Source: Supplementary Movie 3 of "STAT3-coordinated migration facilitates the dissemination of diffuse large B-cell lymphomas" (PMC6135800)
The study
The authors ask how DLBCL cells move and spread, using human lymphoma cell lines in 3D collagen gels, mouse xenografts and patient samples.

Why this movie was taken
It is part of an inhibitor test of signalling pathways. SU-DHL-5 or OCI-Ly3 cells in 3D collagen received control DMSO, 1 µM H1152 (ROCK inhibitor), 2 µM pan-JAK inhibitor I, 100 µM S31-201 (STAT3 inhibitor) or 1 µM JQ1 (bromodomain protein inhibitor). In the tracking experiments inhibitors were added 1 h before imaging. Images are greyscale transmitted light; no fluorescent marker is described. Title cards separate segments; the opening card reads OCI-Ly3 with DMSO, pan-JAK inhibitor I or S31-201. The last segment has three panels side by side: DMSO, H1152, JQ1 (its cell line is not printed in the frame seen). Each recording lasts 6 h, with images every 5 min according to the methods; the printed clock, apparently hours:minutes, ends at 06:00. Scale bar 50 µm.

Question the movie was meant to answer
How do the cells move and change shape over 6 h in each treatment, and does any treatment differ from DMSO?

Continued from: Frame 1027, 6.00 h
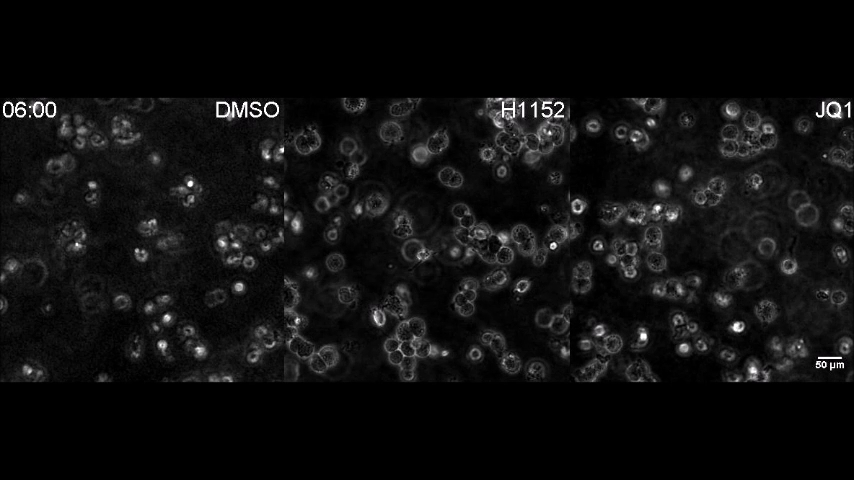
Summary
DLBCL cells in collagen stay mostly rounded and weakly attached, repeatedly changing shape and trading neighbours. This fits amoeboid migration, probably driven by ROCK-dependent myosin contraction, though no molecule was imaged. By the printed clocks, OCI-Ly3 controls moved visibly by 02:30 and their files dissolved and re-formed through 05:50. Clusters under JAK or STAT3 inhibition kept their places but were already compact at 00:00; one S31-201-treated cell still crossed between clusters from 02:50.

SU-DHL-5 controls formed a file by about 02:35, a row by 05:05 and a knot by 05:25. JAK-inhibited cells kept regrouping. STAT3-inhibited cells moved about as much as controls in the first hour, slowed from about 02:00 and were virtually frozen by 05:00, as bright condensed bodies more than doubled. H1152-treated cells were nearly stationary from the first 25 minutes to 06:00, yet some divided, while JQ1-treated cells kept rearranging.

Three cautions: the two SU-DHL-5 DMSO fields are one recording, so they are one control; the OCI-Ly3 images at 05:55 and 06:00 repeat 05:50; and two OCI-Ly3 S31-201 images (01:25 and 02:40) are out of sequence.

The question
The movie answers partly. Control cells travel, regroup and occasionally elongate; after half an hour about four in ten SU-DHL-5 control positions still match. H1152 differs most clearly, with about nine in ten matching throughout (movie times 4.19 to 6.00 h). S31-201 goes from control-like to nearly all matching (2.19 to 4.02 h), a delayed arrest that could be STAT3 loss, injury or off-target chemistry; in other work this compound alkylates many proteins (PMC4991483). Pan-JAK inhibitor I and JQ1 leave about half of positions matching, close to the top of the range of control fields in the paper's other movies, so slowing is possible but not shown. Other work reports that JQ1 slows SU-DHL-5 cells (PMC8508075). In OCI-Ly3 both drugs appear to limit dispersal (0.93–1.93 h), confounded by clustering. No tracks, speeds or replicates are shown, and shape differences are weaker than travel differences.

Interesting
Two drugs stop SU-DHL-5 cells on different schedules. H1152 acts before or soon after 00:00, as loss of contractility should; S31-201 takes hours. The timing is clear, but whether the late arrest is signalling or death is open. Viability dyes, drug washout and STAT3 knockdown would separate them.

ROCK-inhibited cells stall yet still divide: one cell in the compact group splits at about 01:35 and another low in the field by 03:50. One cell also holds a thin process of about 40 µm from 02:00 to 04:00 and withdraws it without advancing. Travel seems to need more ROCK activity than division or protrusion does, but residual ROCK activity is possible. Live F-actin, myosin and nuclear labels across H1152 doses would test this.

Control cells repeatedly assemble into files and rows that dissolve, sometimes along the same route, beside granular groups that barely travel. They may reuse gaps in the collagen or follow neighbours, and cells may differ in contractility, adhesion or health. I am confident of the groupings, not of the cause. Imaging collagen fibres alongside tracked, labelled cells, with adhesion or chemokine-receptor blockade, would separate these.

